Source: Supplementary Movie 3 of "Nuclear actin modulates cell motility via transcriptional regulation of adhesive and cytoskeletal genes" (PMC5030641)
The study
The authors compare parental HaCaT cells, a human keratinocyte line, with HaCaT lines stably expressing GFP-tagged β-actin, either wild type or carrying a nuclear localization sequence (NLS-actin) that makes it accumulate in the nucleus. They examine gene expression, the cytoskeleton, adhesion and cell movement.

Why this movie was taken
It shows the unmodified parental line, the control for a matching movie of NLS-actin cells. Cells move freely on collagen-coated coverslips, with no scratch wound; single cells were tracked by hand in ImageJ for speed and persistence. One panel, grey-scale transmitted light (phase-contrast-like), no fluorescent marker. No clock, label or scale bar is visible in the two frames seen. The movie legend gives 10 min per frame over 18 h, which fits the 112 frames; the methods instead say every 30 min for 24 h. Pixel size is not given.

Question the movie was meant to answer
How do individual parental HaCaT cells behave and move over time when sparsely plated, and how far and how directly do they travel?

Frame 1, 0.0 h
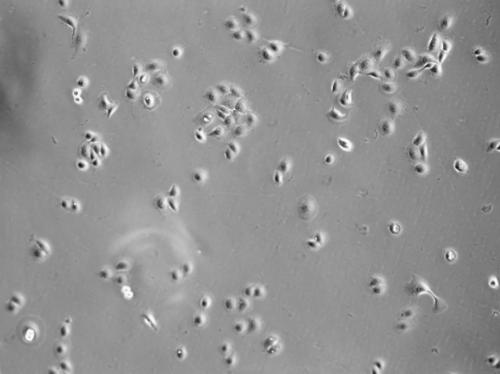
These are parental HaCaT keratinocytes, an immortalised human skin epithelial line, plated sparsely on collagen. In such cells, integrins grip the collagen, Arp2/3-driven actin polymerisation pushes out a lamellipodium, and myosin contraction draws the rear in. Cadherin junctions and desmosomes oppose dispersal by holding neighbours together. Actin also cycles through the nucleus, where it influences transcription, partly by restraining MRTF, the coactivator of SRF, which controls many cytoskeletal and adhesion genes. With no added NLS-actin, these cells should show the baseline speed and persistence against which the nuclear-actin line is judged.

At the start the population is attached but mostly compact, and it is already partly social: single cells sit among many pairs, short chains and islands of up to a dozen or more cells, with bare collagen between them. The pairs could be recent sisters or cells that met after plating; one frame cannot tell. Spreading varies widely. One isolated cell is broad, flat and round, with no obvious front, while another is stretched between two wide ends joined by a narrow neck, or is two cells still tethered. A few strongly refractile, rounded cells are probably mitotic, loosely attached or dying. Movement itself cannot yet be judged.

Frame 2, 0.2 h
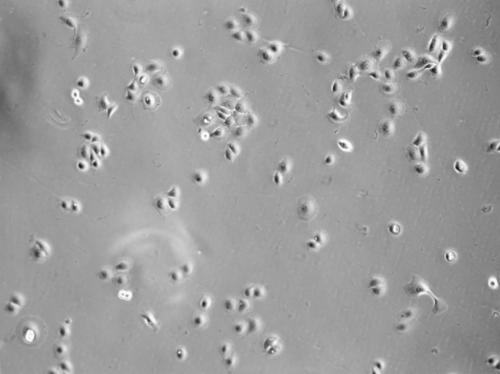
Over this first ten-minute step the keratinocytes remodel their edges but hardly travel: nearly every pair, chain and island keeps its place and its neighbours. Slow protrusion, adhesion turnover and cell-cell contact would all give such small displacements, and one interval cannot separate them.

The clearest change is at the lower margin of the large central island, where an elongated cell has become round and highly refractile. Mitotic entry is a good candidate, since cortical actomyosin tension and loss of focal adhesions round cells up this fast, but detachment or early death would look similar until it divides or respreads.

The refractile doublet beside the loose trio has swung round as a unit, so its grip on collagen is probably weak. It may be recently divided sisters or a dying pair. In the trio above it, one tapered cell has shortened while a thin, flat margin now shows below the group, suggesting local retraction and lamellipodial spreading without net migration.

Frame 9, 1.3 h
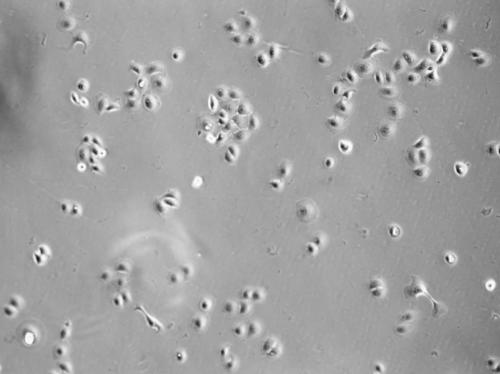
Cell division now stands out more than travel. The round cell at the lower margin of the central island has become a bright, elongated double body, which favours mitosis over death. A solitary flat cell below that island rounded up within about ten minutes, stayed round for over half an hour, and has just lengthened, as expected at anaphase or early cytokinesis. Two cells in the compact island to its left have also rounded, one after the other, but have not yet divided.

The refractile doublet below the loose trio flattened into two ordinary adherent cells within about 20 minutes, so the dying-pair reading now looks unlikely. Sisters rebuilding focal adhesions after division fit better, and some other pairs may arise this way.

Motility is mostly change of shape: a spindle-shaped cell near these sisters has stretched at both ends, while another near the upper left now has an arched front and thin trailing processes, suggesting polarisation. Most islands stay put, probably held by cell-cell junctions.

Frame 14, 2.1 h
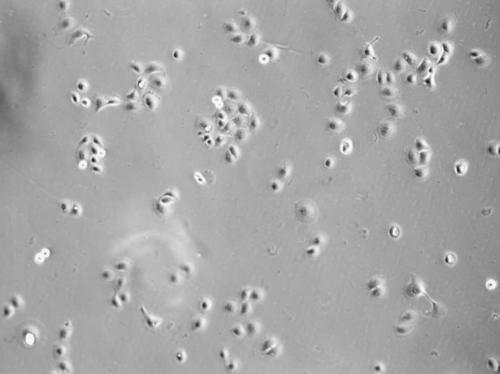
Division is still the most active process, and the central island now shows much of its sequence. A stretched cell at its upper left edge rounded within ten minutes, held that shape for about 20 minutes, then became a touching doublet, confirming mitosis. The double body at the lower margin lost its refractility and flattened into small cells, consistent with daughters rebuilding adhesions in place. Above the island, a member of the pair beside the long thin process narrowed, then rounded, probably entering mitosis.

The solitary cell below the island is less clear: a refractile part now lies beside a thin, flat disc, so uneven daughter respreading, blebbing or damage are possible, and my anaphase reading is unconfirmed. A pair near the left edge rounded together, through synchronous mitosis or lost adhesion.

The spindle cell in the upper right chain shows clearer locomotion, its body contracting toward a broad neighbour and leaving a thin tail. Most islands remain in place.

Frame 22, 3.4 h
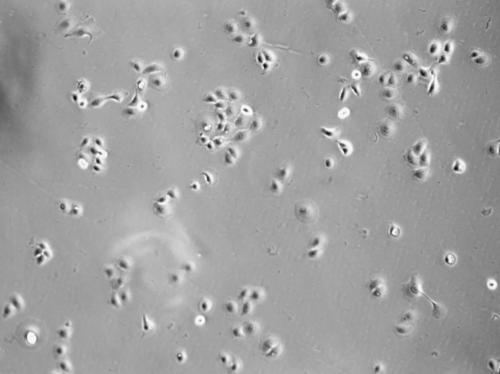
Several candidate divisions now complete, and daughters quickly regain their grip on collagen. The pair near the left edge was in synchronous mitosis: its two rounded cells became four lobes by about 2.6 h, and the four daughters had flattened together by 2.8 h. The rounded cell above the central island also split, and its daughters spread beside their neighbour. The solitary cell below the island yielded two separate, adherent cells, so damage now looks unlikely and my division reading is better supported. Fresh rounding at the island's upper right edge and elsewhere probably marks further mitotic entries.

Locomotion is becoming clearer right of the island. One cell turned crescent-shaped, then elongated until it nearly met a formerly refractile cell that is itself spreading, which suggests Rac-driven protrusion is being reoriented. The spindle cell in the upper right chain pulled in its tail and broadened against its neighbour. These displacements are still about a cell length or less, and most islands hold together.

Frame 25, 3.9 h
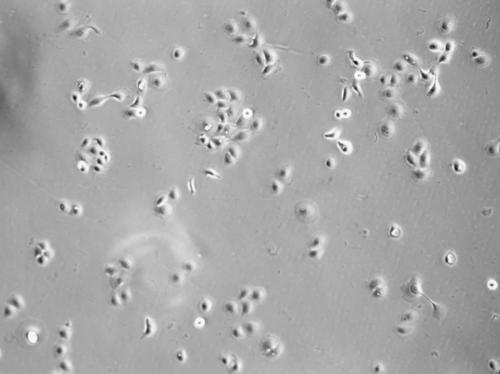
Daughter cells are now turning regained adhesion into movement. The two progeny of the formerly solitary cell below the central island drift apart and lengthen into narrow crescents, the clearest motility of this interval: the distance between them grows by roughly half in 30 minutes. Each lies roughly crosswise to its direction of travel, with the sisters on opposite courses. That resembles the gait known in other keratinocytes, which migrate with a single broad protrusion and a contracting rear [PMC10881163]; here the front is inferred from shape and displacement. Contact inhibition or post-mitotic respreading could set the opposite directions.

Division continues alongside. Right of the island, one refractile cell became two lobes within ten minutes and is now two distinct round daughters, one already less refractile. The round cell above them has just elongated, probably at anaphase. The rounded cell at the island's upper right edge has not divided. In the trio above the island, the lower cell has stretched obliquely but stays attached. Elsewhere most islands hold position, so these two sisters are exceptions, and many other solitary cells are just as still as the islands.

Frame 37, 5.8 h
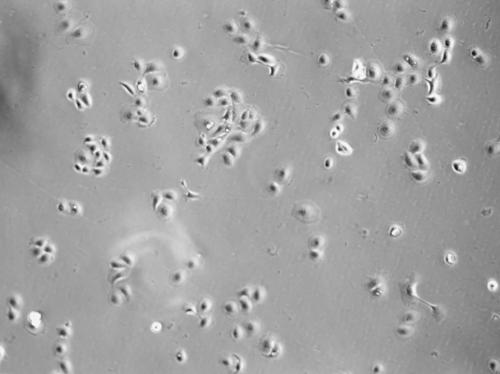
Division and locomotion now alternate in the same cells. Below the central island, the sparse crescent-shaped cell at the lower margin crept a short way, then lost its polarity and became round and refractile by 5.5 h. Right of the island, the earlier crescent did the same sooner: it was round by 4.5 h, split by about 5.2 h, and its daughters are now darkening. Mitotic entry probably dismantles focal adhesions and stiffens the cortex, ending each bout of crawling. The margin cell's rounded neighbour split by 4.2 h, and its daughters were reaching toward an adjacent cell by 4.9 h.

At the lower left, a bright refractile body had lain on one broad flat cell since the start. That flat cell drew in at about 4.4 h, making a bright double body, and a thin margin is now reappearing, so lost adhesion or an abortive mitosis is likelier than a clean division.

The island's upper-edge cell and the round cell of the compact left island divided and flattened in place. The drifting sisters lost their crescent gait: one rejoined the island's lower edge, the other became three-armed. In the upper left, the stretched body parted, one half joining the nearby cluster and the other moving away.

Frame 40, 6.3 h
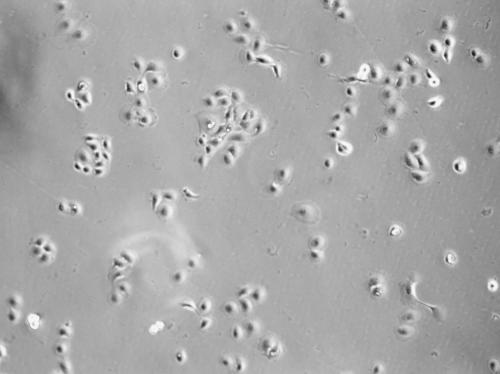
Polarised cells now resolve competing pulls mostly by letting go at one end. In the right-hand chain, a cell stretched between two neighbours released the lower one within about ten minutes and recoiled into a refractile ball against the upper one. Actomyosin tension probably exceeded its adhesion there, although mitotic entry could do the same. The three-armed sister withdrew its upper arm and became a small two-ended crescent, supporting the idea of competing protrusions. In the upper left, the detached spindle shortened abruptly and now sits compactly against the cluster, so its escape was brief.

The rounded former crawler near the lower margin has split into two lobes, confirming mitosis about an hour after it lost its crescent shape. Daughters right of the central island have lost their refractility as they respread. At the lower left, no separate daughters have appeared around the refractile body; a faint skirt beside it suggests that the underlying cell is starting to respread. Most islands are unchanged.

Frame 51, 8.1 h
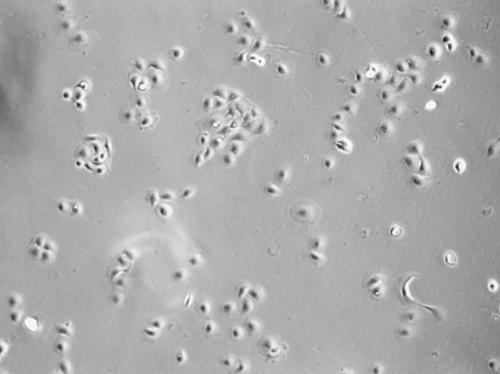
Mitosis and release of adhesions still account for most of the change. In the cluster above the central island, a cell rounded by about 7.0 h and was a doublet by 7.6 h, so it was dividing; the neighbour once stretched beside it had separated and become compact, perhaps as rounding weakened their contact. At the far right, one refractile cell now forms two bodies, probably daughters. The cell below it rounded by 7.0 h and has just elongated, possibly at anaphase. The former crawler's daughters flattened by about 7.0 h. At the lower left, the broad flat cell is regaining its wide rim with the bright refractile body still on it, so its loss of spreading was temporary and gave no visible daughters.

In the right-hand chain, a spindle cell abandoned its long process between about 7.1 and 7.5 h and drew up beside its neighbours, as expected when myosin tension overcomes rear adhesion. Cells of the compact left island curved around one another without dispersing, so junctions probably permit internal rearrangement while limiting escape.

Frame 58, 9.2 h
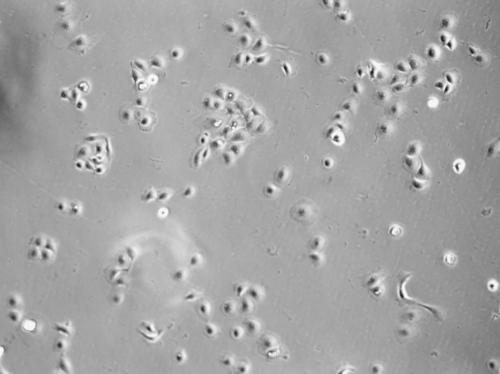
Daughter cells rebuild adhesions while other cells enter mitosis. Above the central island, the refractile doublet had spread into two adherent cells by about 8.8 h, completing that division in place. The far-right refractile bodies began flattening by 8.4 h and now form a small group, supporting the daughter reading. The rounded cell below them lost its dark centre at about 8 h and has since broadened, yet no separate daughters are visible more than two hours after rounding. Overlapping daughters that are slow to spread, mitotic delay, weak adhesion or death are all possible.

A cell below the short row, under the compact left island, rounded by about 8.9 h and separated from its neighbours. Another rounded in the upper-left cluster by 8.8 h. Both are probably entering mitosis.

At the lower end of the right-hand chain, the striated refractile cell drew up against the cells above and compacted without dividing. Near the bottom, a pair lengthened into nested crescents, and a narrow refractile cell flattened and extended toward a neighbour, probably through renewed lamellipodial protrusion. Net travel remains short.

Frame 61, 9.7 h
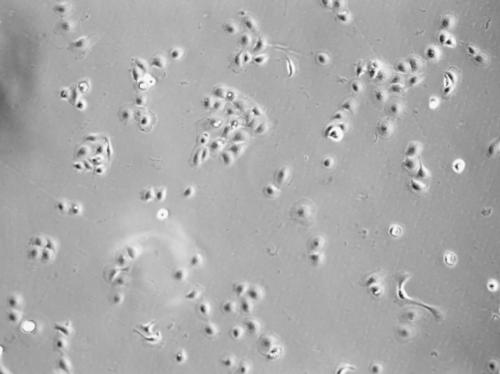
The keratinocytes are mostly pulling in processes and tightening contacts, with little dispersal. In the far-right group of probable daughters, the outlying cell closed the gap and the cells drew into a narrow column, consistent with new cell-cell contacts coupled to actomyosin contraction. Near the bottom, one of the nested crescents kept its long arm until about 9.6 h, then withdrew it within ten minutes into a blunt, curled end, as expected when distal adhesions release and contraction pulls the process in. A spindle cell to its upper right also shortened.

Protrusion continues too: the lone cell beside the cluster above the central island stretched into a thin crescent by 9.6 h, but barely travelled, so polarisation has not yet become migration.

In the upper-left cluster, the rounded cell lengthened and now presses against a neighbour. Cytokinesis is possible, but separate daughters are not clear. The round cell below the short row is unchanged. The far-right refractile cell has broadened and shows a curved internal boundary, so it may be dividing or hold two overlapping daughters.

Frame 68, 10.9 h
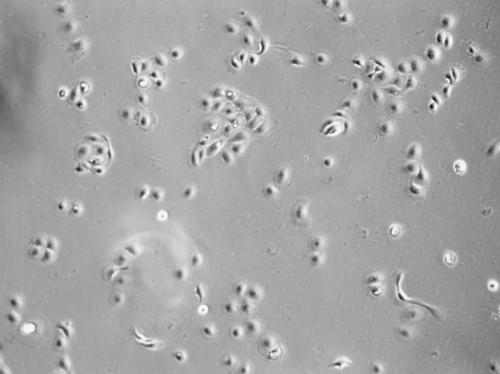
A slow division becomes clear. The far-right rounded cell resolved into two lobes by 10.4 h and is now two darker, less refractile daughters, about three and a half hours after it rounded. Either mitosis was prolonged, or the daughters separated earlier, one over the other, and were slow to spread. In the upper-left cluster, the refractile body became two dark, flattening cells by about 10.4 h, supporting cytokinesis, while an older round body remains. South of the central island, a spread cell rounded by 10.4 h and is still round, probably in mitosis.

Polarity now produces a little travel. The lone crescent beside the upper cluster turned obliquely, shortened and broadened as it advanced about half a cell length toward an isolated neighbour, consistent with one protrusion becoming dominant. South-east of the island, the broad, flat, solitary cell that had shown no front has begun to indent on one side, so its radial symmetry is breaking.

At the lower end of the right-hand chain, the refractile cell lengthened between curved neighbours, suggesting partial readhesion. The crescent pair near the bottom stayed together and realigned. The round cell below the short row remains undivided after two hours.

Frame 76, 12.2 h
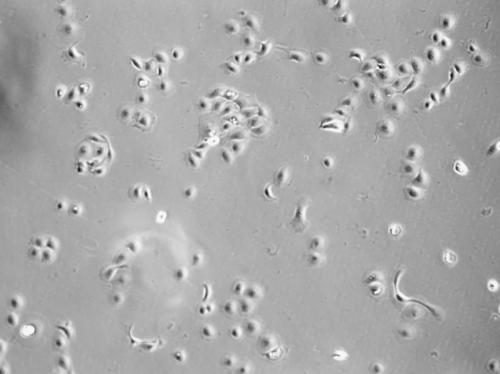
Mitosis again drives the fastest changes. In the central island's lower left arm, an elongated refractile cell rounded between about 11.0 and 11.4 h and is still round, a likely mitotic entry in which the cortex stiffens while neighbours hold their places. South of the island, the rounded cell split by 11.4 h and its daughters had lost refractility by 12.0 h, confirming division about an hour after rounding. The round cell below the short row has only just lengthened, after more than three hours; late anaphase onset is possible, but no daughters are visible.

Adherent cells mainly reshape. The broad flat cell south-east of the island has drawn in at its waist and elongated, keeping a wide, thin lamella at one end, so an unpolarised cell has gained an axis without leaving its place. The cell above the new daughters went through a three-armed stage, then settled into a crescent beside them, as if one protrusion axis had prevailed. In the upper left, a broad flat cell drew in to a small star with thin processes, suggesting contraction against persistent adhesions. The long bent cell at lower right barely moved, so elongation alone does not produce travel.

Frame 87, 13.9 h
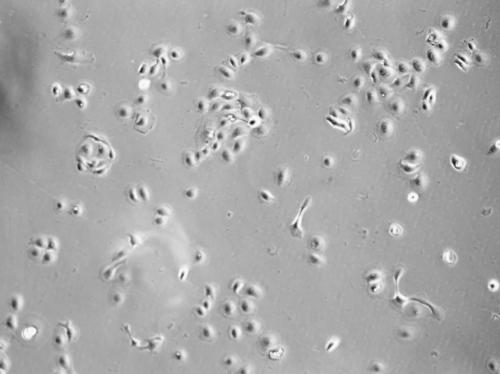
Mitoses finish while cell-cell tethers fail. The round cell below the short row lengthened, resolved into two lobes by 12.8 h and now has flattened daughters, so it did divide, having stayed round for about 3.3 h before lengthening. In the central island's lower left arm, the rounded cell was replaced by small spread cells in a row by about 13.0 h, probably its daughters. At the base of the right-hand column, a flat cell narrowed, then rounded and separated by 13.6 h, a likely mitotic entry; another has just rounded at the island's right edge.

At the far right, cells strung along a thin process lost their link between 13.0 and 13.3 h, then drew into two compact groups. Actomyosin tension probably outpulled that tether, so contraction here gathers cells locally while splitting the chain.

In the upper left, the small star-shaped cell respread into a broad, flat, elongated form, so its contraction was reversible. South-east of the island, the formerly broad, round cell narrowed further, its body now a thin bridge between two ends. It scarcely travelled, which suggests that adhesions at both ends oppose its contraction.

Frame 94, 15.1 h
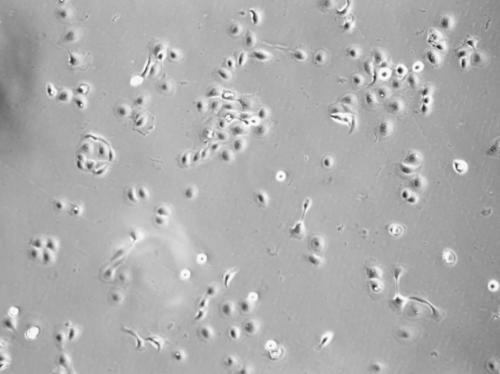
Mitotic entry now comes in a burst, and the fastest changes are losses of adhesion. In the large upper-right cluster, a broad cell ringed by neighbours drew in and rounded by 14.6-14.8 h, then two cells in the adjoining chain rounded by 15.1 h. Shared ancestry could explain such close timing, though chance is possible. Solitary cells south-east and south of the central island also rounded and stay undivided. Probably their focal adhesions are dismantled as cortical tension rises.

The rounded cell at the base of the right-hand column formed two lobes by 14.6 h and now has darker, respreading daughters, confirming mitosis about an hour after rounding. At the central island's right edge, a refractile cell has become a probable doublet.

In the southern group, one cell parted from its neighbour by 14.6 h, became a crescent and moved about a cell length away while that neighbour rounded, perhaps because their contact weakened. The upper-left star cell contracted again, so its spreading is cyclic, without much travel.

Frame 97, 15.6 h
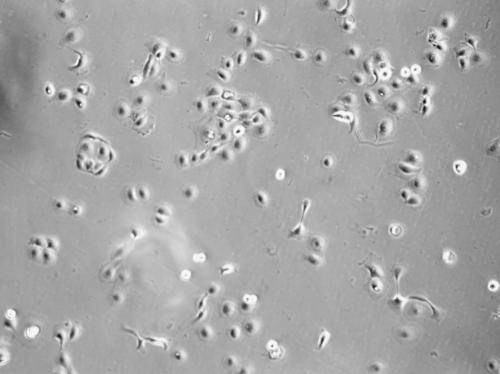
The burst of mitotic entries now yields daughters. South of the central island, one solitary round cell became two lobes by 15.2 h, and its daughters then pivoted and pressed together. In the southern group, the rounded neighbour split by 15.4 h. The solitary cell south-east of the island has just lengthened, possibly at anaphase. Inside the island, a broad cell narrowed by 15.4 h and was round by 15.6 h, probably entering mitosis, while the doublet at the right edge lost its refractility, which supports its being respreading daughters.

The rounded cells in the upper-right cluster remain undivided. The two in the chain drew together until nearly touching, perhaps because weakened substrate adhesion lets neighbours move them.

Polarity is being reset without much travel. The southern crescent shortened to a compact body by 15.2 h, then lengthened along a new axis, so protrusion restarted elsewhere. The upper-left star cell became an arched crescent. At lower right, the upper cell of a pair contracted into a spiky form, probably held by residual adhesions.

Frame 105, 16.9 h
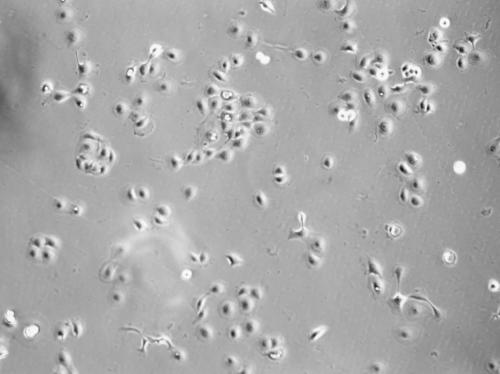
The burst of mitotic entries has resolved into daughters, and their respreading is fast. The solitary cell south-east of the central island formed two lobes by 15.7 h and is now a flattened, touching pair, confirming anaphase. The round cell inside the island became a double body by 16.2 h, and its daughters are now nearly indistinguishable from their neighbours, so cytokinesis proceeded without visibly opening the island. In the upper-right chain, both rounded cells divided almost together, leaving four clustered bodies; the round cell beside them has not clearly divided.

Other cells round up. At the lower end of the right-hand chain, the long-lived striated refractile mass condensed into two tightly apposed round bodies by 16.5 h, through mitotic rounding or lost adhesion. One cell at the end of the chain above the island drew in by 16.1 h, was round by 16.2 h and is now two-lobed. Another, in the upper-left cluster, has just rounded while still tethered.

The southern crescent arched and advanced less than half a cell length by 16.4 h, then compacted, so its protrusion was again short-lived. The upper-left star cell collapsed its crescent into a compact body trailing one thin process, probably because contraction outpaced adhesion release.

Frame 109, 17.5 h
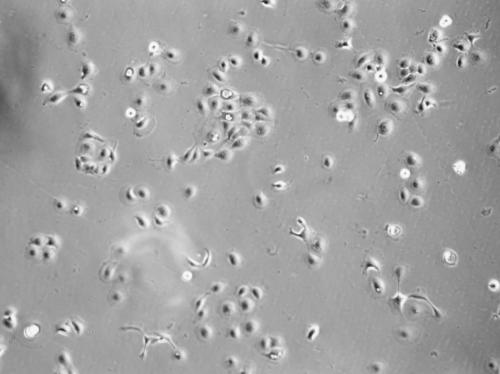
The keratinocytes finish one wave of divisions as others enter mitosis, and some new sisters now separate by crawling. The pair south-east of the central island parted by 17.4 h, each narrowing crosswise to its path as it moved a short way from the other. A pair south of the island became two facing crescents from about 17.2 h. Both recall the gait of the earlier drifting sisters and probably reflect renewed lamellipodial protrusion after respreading. The island also loses a member: the cell at the tip of its lower left arm broke contact at about 16.5 h and has kept advancing outward, a rare directed departure in which traction probably overcame its junctions.

The two-lobed cell at the end of the chain above the island resolved into two darker daughters by 17.2 h, confirming mitosis. The four daughters in the upper-right chain flattened among their neighbours, while the round cell beside them remains undivided. In the right-hand column, a spread cell rounded within about ten minutes, a likely mitotic entry; another rounded by 17.4 h below the upper-left cluster, whose own rounded cell lost its tether.

The upper-left star cell withdrew its trailing process, consistent with rear adhesions finally releasing. Most other islands stayed intact.

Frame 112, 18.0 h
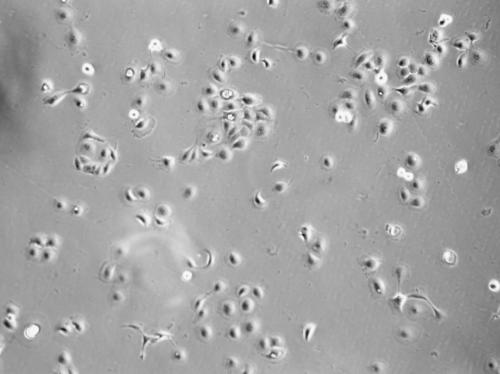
Division and sister separation continue to the end. The rounded cell in the right-hand column lengthened by 17.8 h and is now two-lobed, confirming mitosis about half an hour after rounding. Not every rounded cell follows: one south of the central island has stayed round since about 14.1 h, and one in the upper-right cluster since 14.8 h, without visible daughters, so mitotic arrest or failed adhesion is possible there. The compact upper-left cell, the former star cell, became round and refractile by 17.8 h; mitotic entry is likely, so its last retraction may have been the start of rounding.

The new daughters above the central island have parted, each narrowing crosswise to the path between them. Of the south-eastern sisters, the upper crept farther as a crescent while the lower flattened and broadened. The branched cell south-east of the island pulled in its arms by 18.0 h, and near the bottom a spiky cell lost its link to a neighbour, both consistent with contraction outpulling adhesions.

The cell that left the island's lower left arm has gone about one cell length outward in three hours. Most islands remain cohesive, and over 18 h the control line polarises repeatedly, but excursions are mostly short and often redirected, or interrupted by contact or division.

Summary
Parental HaCaT cells alternate between adhesion, short bouts of polarised movement and division. They start attached and mostly compact, as singles, pairs and islands. Many round up by losing spread adhesion, divide and respread, usually within about 1-2 hours. A rounded pair on the left became four cells by 2.8 h. Sisters below the central island crept apart as crescents around 3.9 h, but by 5.8 h one had rejoined the island and the other had become three-armed. Two other crescents stopped crawling to round up and divide at 4-6 h. Rounding recurred throughout, with bursts around 15 h and new daughters to the end. A few refractile cells neither spread nor divided in 18 h. Between divisions, cells extended processes, then often contracted or snapped tethers, as at the far right by 13.3 h. Most islands stayed cohesive while cells rearranged inside them, though one cell left the tip of the central island's arm after about 16.5 h. Integrin adhesion, actin-driven protrusion, myosin contraction and cadherin junctions probably explain this balance, but none was labelled. Nothing here reports nuclear actin.

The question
The movie answers this partly. Sparse parental cells mostly stay near where they started: they change shape repeatedly, polarise briefly and move a fraction of a cell length before stopping, turning, touching a neighbour or dividing. Automatic tracking of cell bodies, corrected for stage shift, gives a median net displacement of about 4 pixels in 5.8 h, roughly a quarter of a compact cell's length (17-20 pixels); the top tenth exceeded 13 pixels and the farthest reached 28. Path straightness fell from about 0.6 over 5.8 h to 0.5 over 11.7 h, so persistence is modest. Solitary cells did not go farther than cells with neighbours, partly because many singles, including refractile ones, hardly moved. The clearest crawling is at 3.9 h and 16.4-18.0 h. True speed cannot be given: pixel size is absent, the frame interval is disputed, and automatic tracks lose fast or dividing cells. The same tracking of the matching NLS-actin movie gave a smaller median, about 2.5 pixels over the same number of frames. That field is denser and its stated duration does not fit its frame count, so the difference is suggestive only.

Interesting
First, rounding before division lasted from about half an hour to 3.3 h (8.9-12.2 h, below the short row), while two cells rounded at about 14.1 and 14.8 h had not visibly divided by 18 h. Long cases could reflect delayed spindle assembly or weak adhesion. I am confident of the variation, not the cause; H2B and tubulin reporters would time mitosis directly.

Second, some sisters separated as crescents lying crosswise to their paths, on opposite courses (3.9, 17.4 and 18.0 h), whereas the four left-edge cells stayed together from 2.8 to 18 h. Post-mitotic polarity may be set by the division axis, with junctions deciding whether sisters leave. I am moderately sure of the pattern from few cases; lineage tracking, with E-cadherin blocking, would test it.

Third, the compact left island opened into a ring-like group, with elongated cells curved along its edge by 9.2 h and still there at 18 h. A contractile margin is my guess, with low confidence; myosin and F-actin imaging plus laser cutting of the edge would test it.

